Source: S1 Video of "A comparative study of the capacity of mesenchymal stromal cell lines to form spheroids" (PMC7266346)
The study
The authors culture mesenchymal stromal cells (MSCs) in a methylcellulose-based medium and compare primary human bone marrow MSCs with human (HS-27a, HS-5) and mouse (MS-5) stromal cell lines. They examine spheroid-forming capacity, physical features, proliferation and cell death.

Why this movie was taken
It is the time-lapse of the primary human MSCs, the reference for the cell lines, which have their own videos. The cells came from bone marrow of donors without blood disorders. 30,000 cells were seeded in one well of a U-bottomed 96-well plate, in medium with 0.5% methylcellulose (MethoCult SF H4236), and followed for about 24 h in a microscope incubator controlling temperature and CO2. Single panel, greyscale, apparently transmitted light; no fluorescent marker or drug treatment is mentioned. The printed clock (h:min) runs from 00:00 to 23:40; the frame count suggests about 5 min between frames. Scale bar 200 µm.

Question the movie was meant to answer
How does the arrangement of the seeded cells change, if at all, over the first day in this culture, and on what time scale?

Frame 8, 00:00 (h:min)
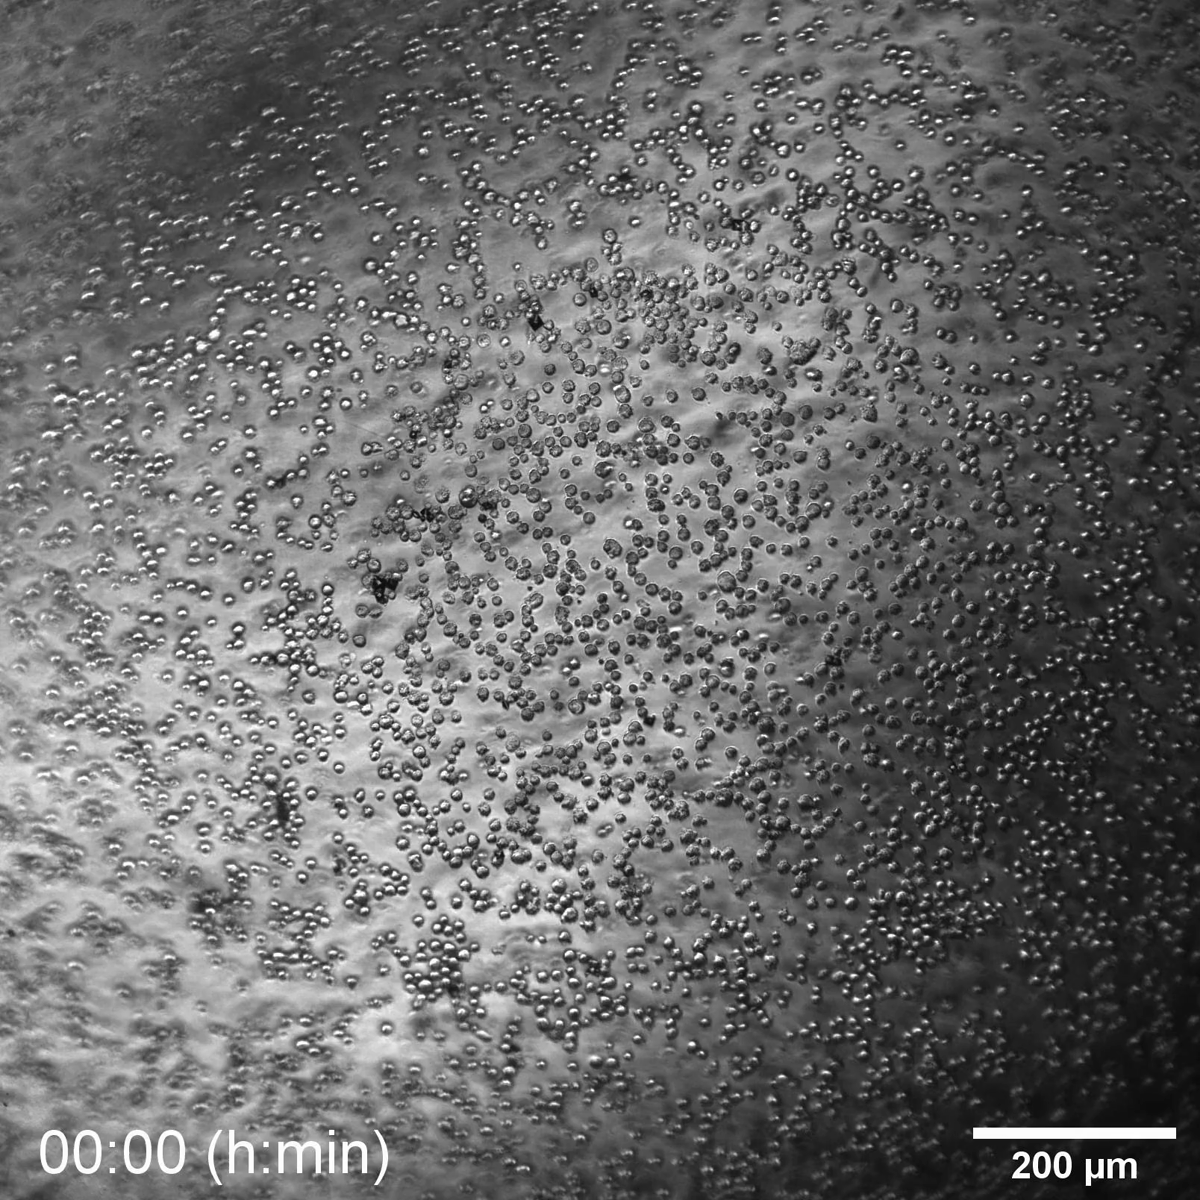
Primary marrow MSCs are anchorage-dependent stromal cells that normally spread, pull on matrix through integrins and actomyosin, and contact one another through cadherins. Here they probably have little to grip: low-attachment conditions seem intended, although the plate coating is not stated. Methylcellulose thickens the medium and offers no known integrin ligand, and the U-shaped floor lets gravity gather cells toward the centre. In other spheroid cultures, integrins binding cell-borne matrix make the first loose links, then cadherin adhesion and cortical contraction compact the aggregate. The experiment asks whether these donor cells do this by themselves within a day, and how fast.

At the start the MSCs are rounded and mostly single, about 10–20 µm across, as expected of cells recently detached from a culture dish, with their cortex drawn in and no spread lamellae. They lie scattered over the curved floor, the outer ones out of focus as the wall rises. Many already touch in pairs, short chains and small clumps, but cell outlines stay distinct, so this is probably chance contact from settling rather than established cohesion. A few dark, irregular clumps may be debris or dead cells. No spheroid exists yet, and one frame cannot show whether the cells are motile or adhesive.

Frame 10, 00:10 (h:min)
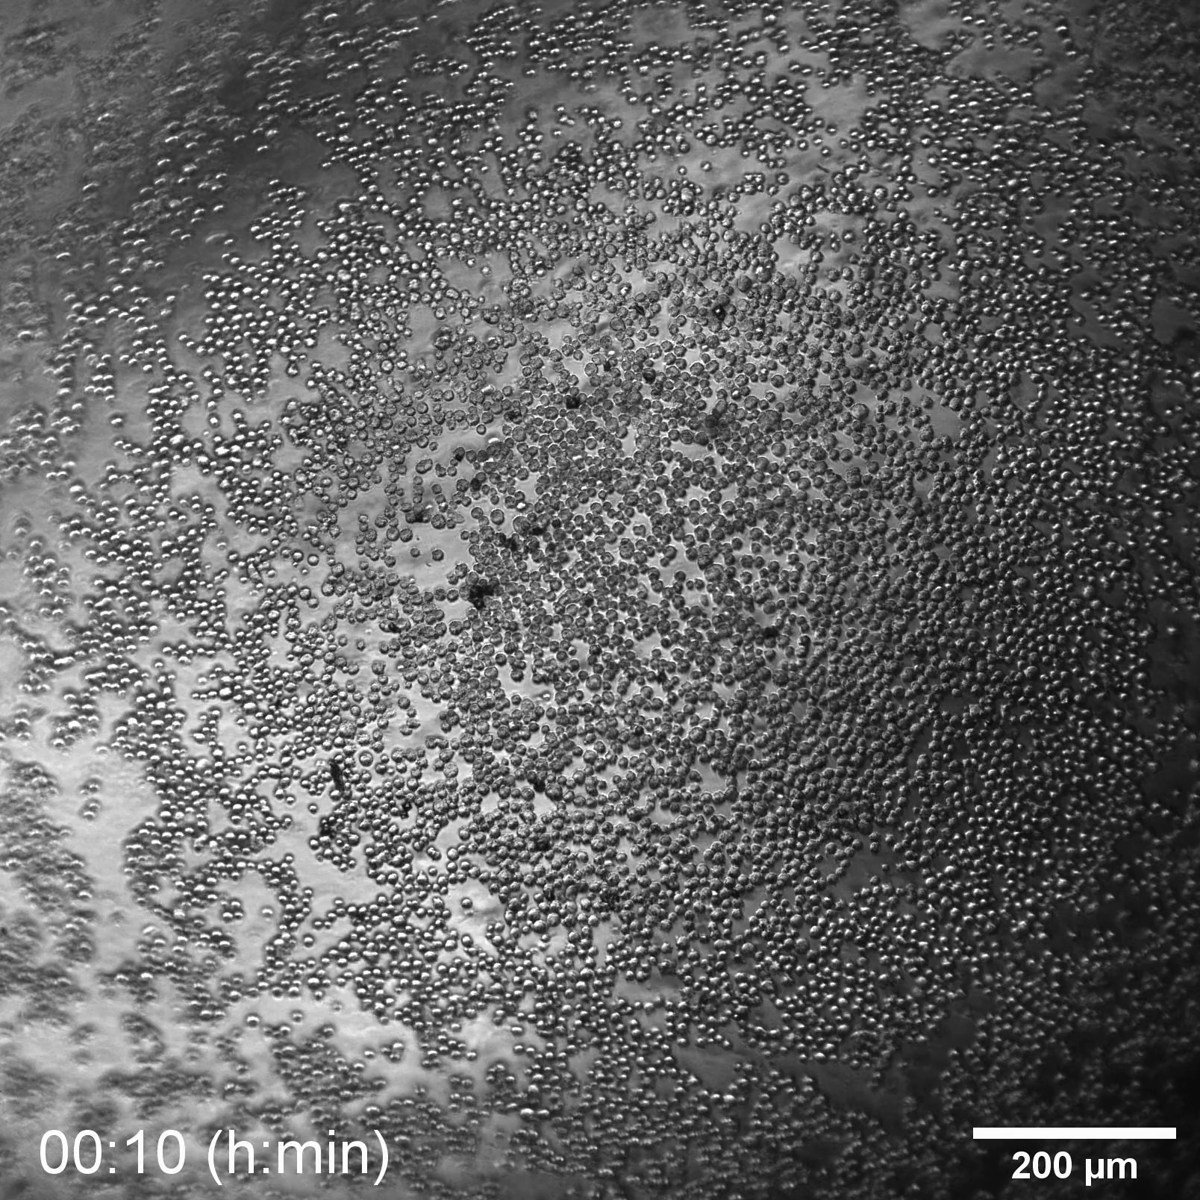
The MSCs are still being delivered to the well floor by gravity, which packs them into a crowded layer before they have had time to build much adhesion. Within ten minutes many more cells are in view, far too fast for division, so they have probably sunk out of the viscous methylcellulose or slid down from the curved wall. The dark clumps act as passive tracers: those on different sides move toward the centre, the fastest by roughly 60–70 µm in five minutes. Crawling MSCs typically manage about 1 µm/min or less, and inert-looking clumps travel too, so sliding or slow fluid flow explains this better than migration.

The cells now form an almost continuous sheet on one side of the centre and touching rafts around bare gaps elsewhere. They remain round and separately outlined, without visible spreading or compaction. Early integrin or cadherin bonds may be starting at these contacts, but crowding alone could produce this pattern.

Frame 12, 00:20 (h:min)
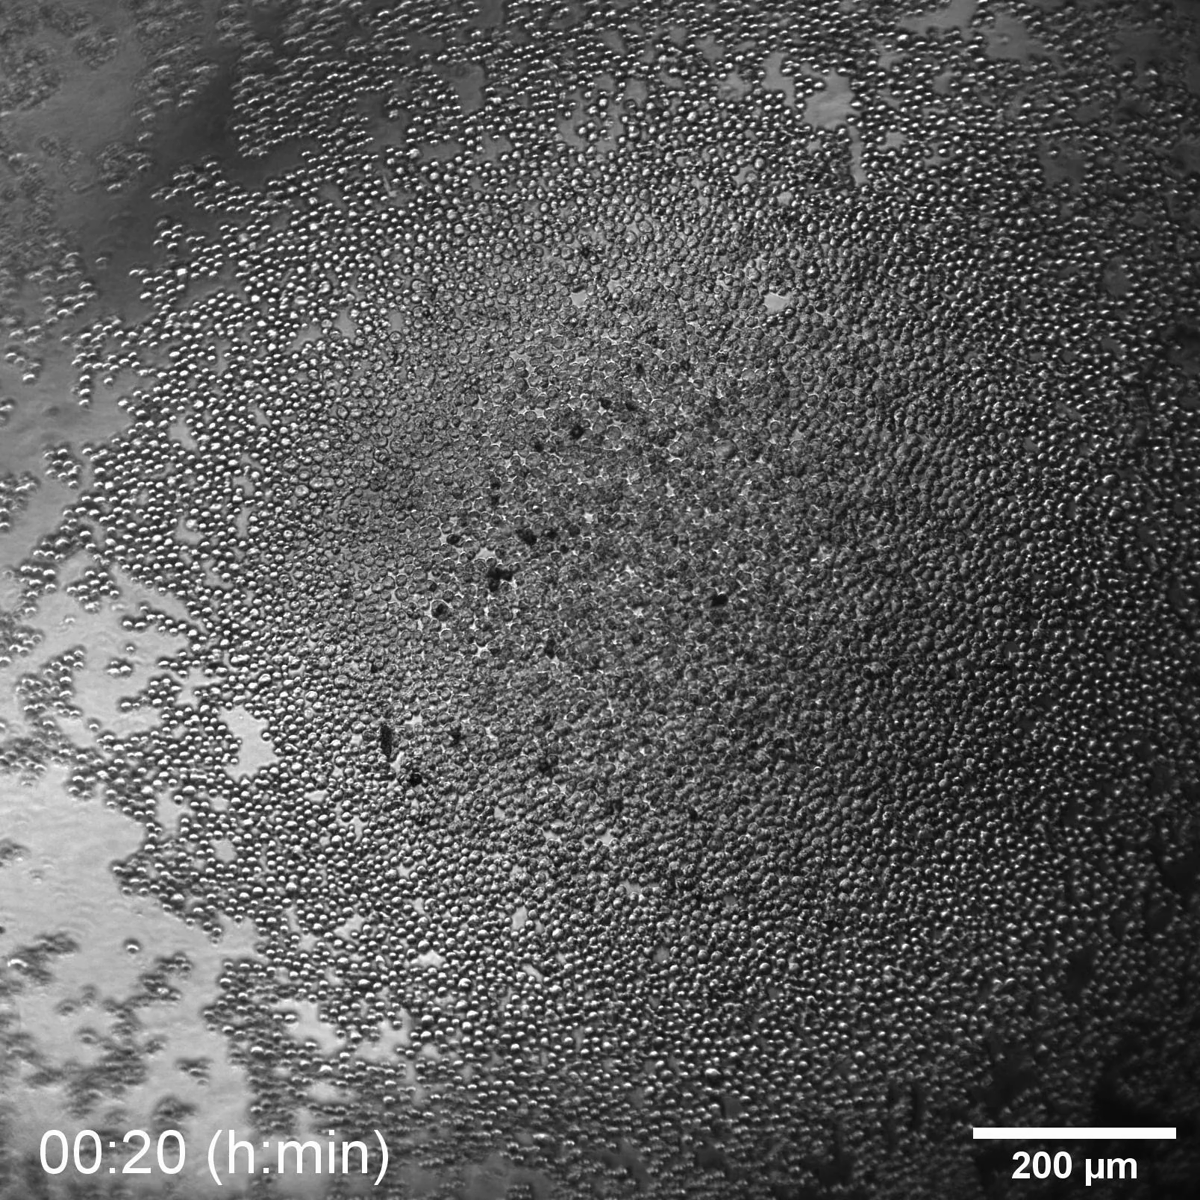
The MSCs are closing up into a continuous, crowded bed, still mainly because gravity is funnelling them down the U-shaped floor. The dark clumps again converge from opposite sides: two off-centre ones each drift about 55–60 µm inward in ten minutes, fairly evenly, while one nearer the middle moves only about 25 µm. That is slower than the fastest earlier tracers, as expected where the slope flattens and neighbours get in the way, but it probably still exceeds MSC crawling speed.

Incoming cells have filled most of the central gaps, where outlines now crowd and may overlap, so a second layer could be starting. On the sparse side, rafts slide inward and merge, leaving barer floor behind them. Their group movement could mean weak adhesion, but shared sliding would look the same. The cells remain round and the bed's edge ragged, without the smooth, tightened border expected if cortical contraction were compacting a cohesive tissue.

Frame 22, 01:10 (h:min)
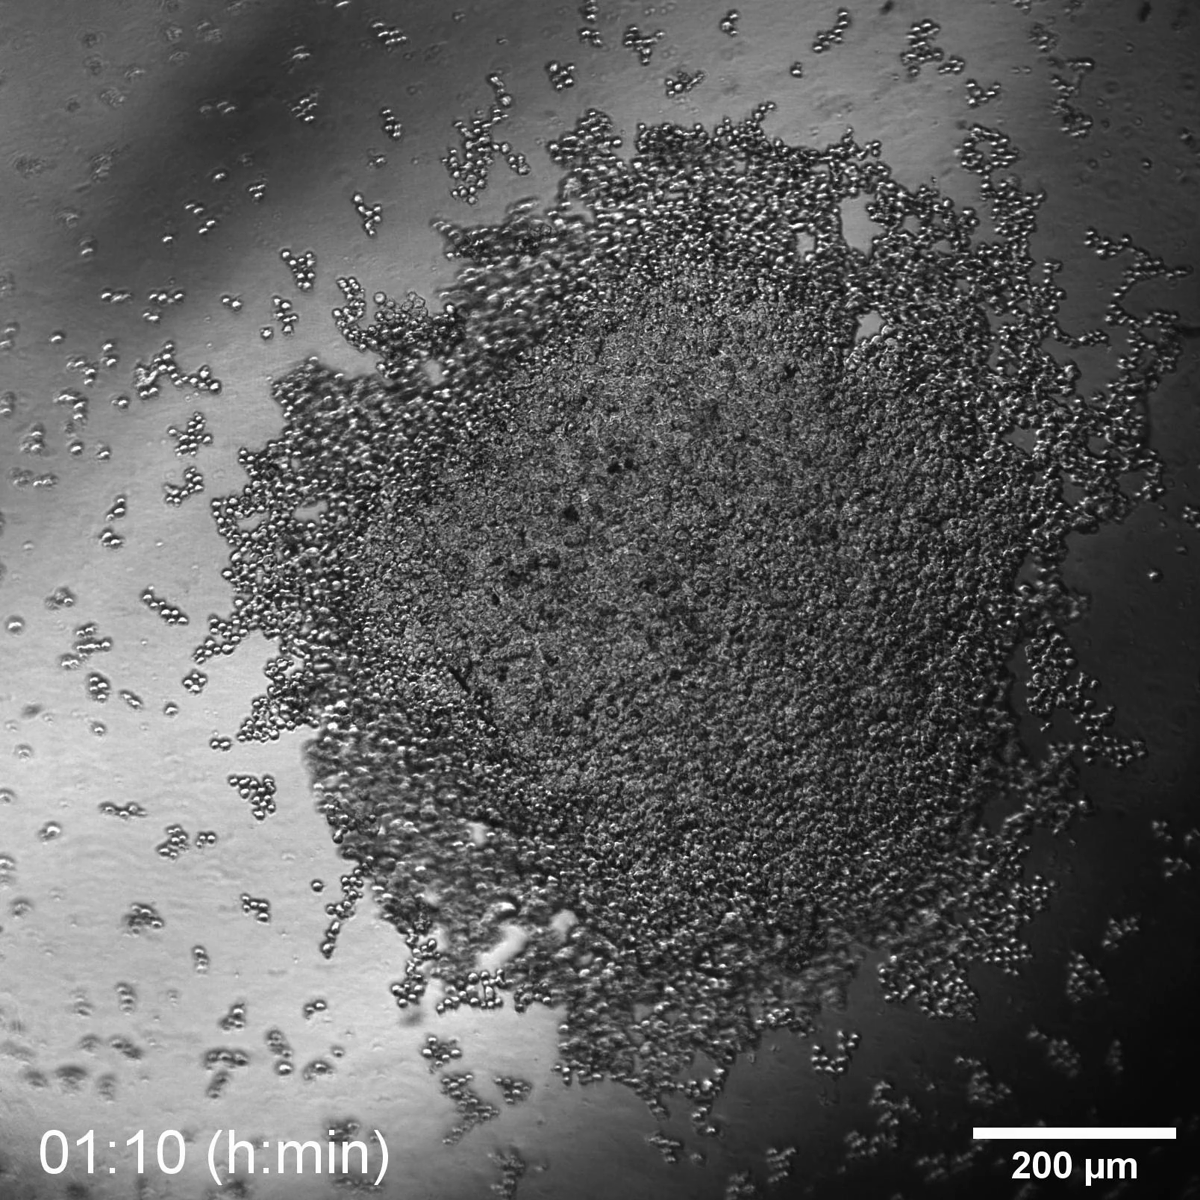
The MSCs have begun to behave as a linked sheet rather than a pile of settling grains. From about 00:30 the whole bed converged evenly, by about 1% per minute in every direction, so its parts drew together by roughly a third while single outlines were lost and the middle darkened, probably through stacking. Loose cells sliding into a bowl could do the same. Between 01:00 and 01:10 the border drew in on nearly every side, by roughly 50–80 µm, somewhat more than that even convergence predicts, leaving a ragged mass about 0.9 mm across with small clusters stranded outside.

Two gaps near the border travelled inward with their surroundings instead of filling in, and parts of the rim have become blurred, one with a sharp, straight edge, as if lifting or folding over. Loose cells sliding independently should not do this, so adhesion now looks likely, favouring the weak-adhesion reading of the earlier rafts. Integrin–matrix links and early cadherin contacts are plausible, with actomyosin perhaps supplying the pull, but gravity could still drag a cohesive sheet downslope. The rim cells remain round, so tight compaction has not started there.

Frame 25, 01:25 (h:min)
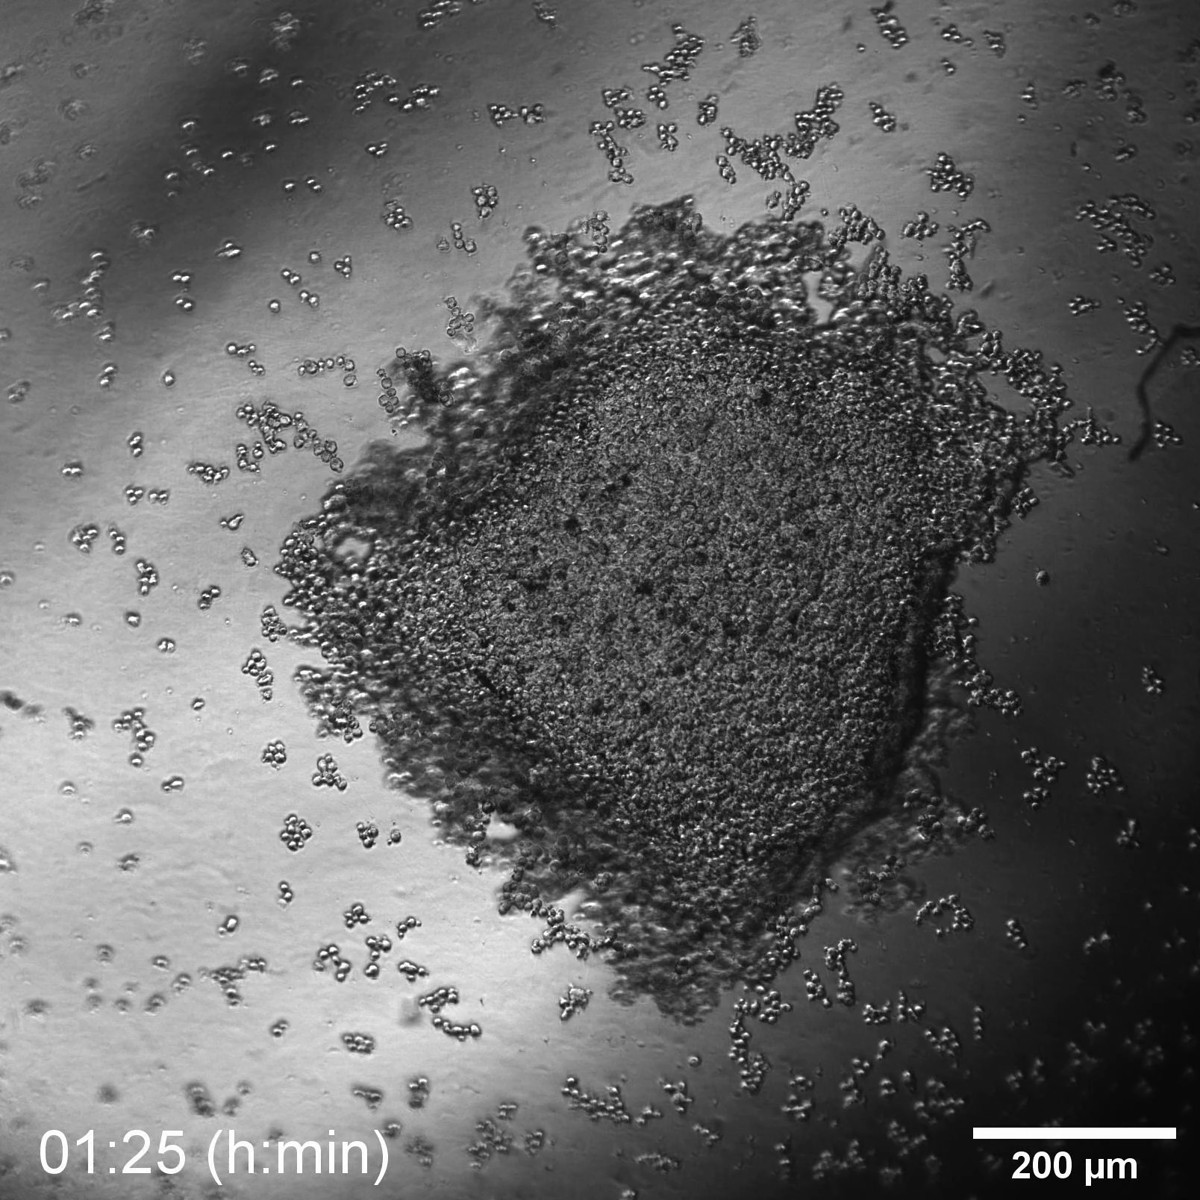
The MSC sheet is now retracting as one piece, tightening throughout while its rim folds and thickens. In 15 minutes it shrinks from roughly 0.9 to 0.75–0.8 mm across, with the top edge moving in by about 90 µm. Dark clumps across the interior draw about 10% closer together, evenly in all directions, so interior compaction accounts for about half or more of the change and the margin for the rest. The rim is blurred and darker along much of its length, probably lifting out of focus, and a dark, nearly straight ridge develops along one side, consistent with a fold.

Chains of cells bordering gaps are drawn in with the sheet, so contacts can probably carry load. The 6 µm/min top-edge speed exceeds single-cell crawling, but loose clusters outside slide downslope about as fast, so speed alone does not show active contraction. Small actomyosin contractions summed across linked cells, a little under 1% shortening per minute, could also produce it. Upward curling would argue against downslope sliding alone, although gravity may still push the rim and buckle it. Outside, some clusters are left behind. Rim cells remain round.

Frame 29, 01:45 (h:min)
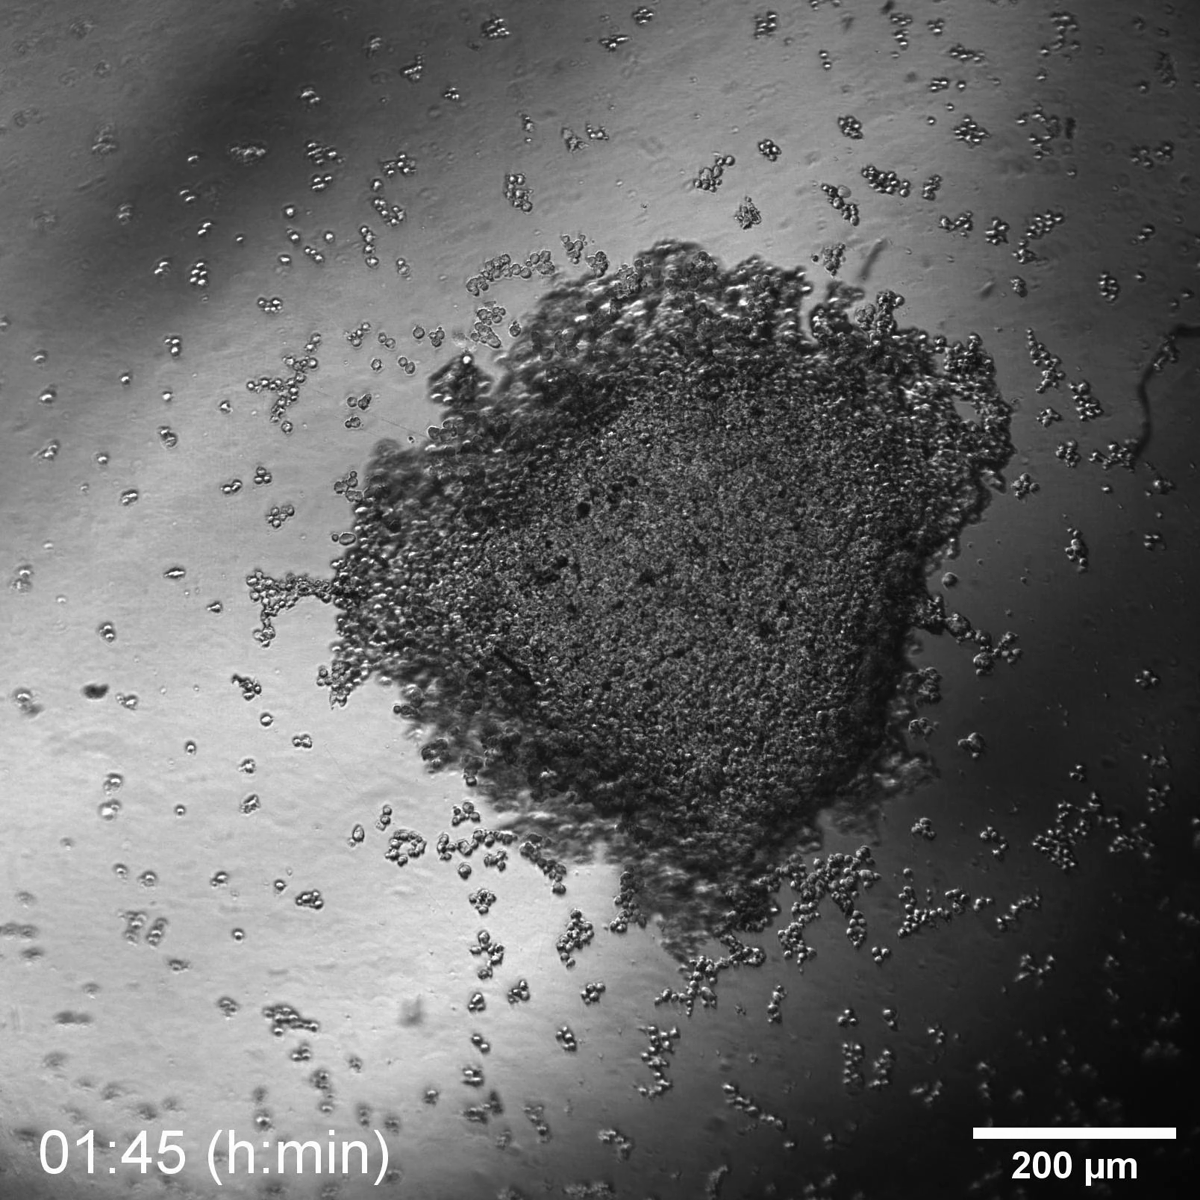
The MSC sheet keeps pulling itself in, more slowly, and its interior now compacts in step with its border. It goes from about 0.75–0.8 to 0.7 mm across, each edge moving roughly 40–60 µm in 20 minutes (2–3 µm/min, against about 6 at the top edge before). Dark clumps in the middle draw another 10% closer, evenly in all directions, which matches the shrinkage of the whole. A rod-shaped dark clump, carried inward since the start, now lies inside the lower-left border and travels with its neighbours. One left-hand gap has closed.

Loose clusters slide inward at about 5–8 µm/min, faster than the rim, so the packed sheet probably resists the pull, whatever its source. Below, they join into chains and reach the margin in sharp focus while the adjoining rim stays blurred, supporting a rim lifted off the floor. On the left, a branched chain has docked and holds on, so gravity is still delivering cells that contacts can capture. Actomyosin tension across these contacts probably contributes to the retraction, and gravity may too. The rim remains ragged, its cells round.

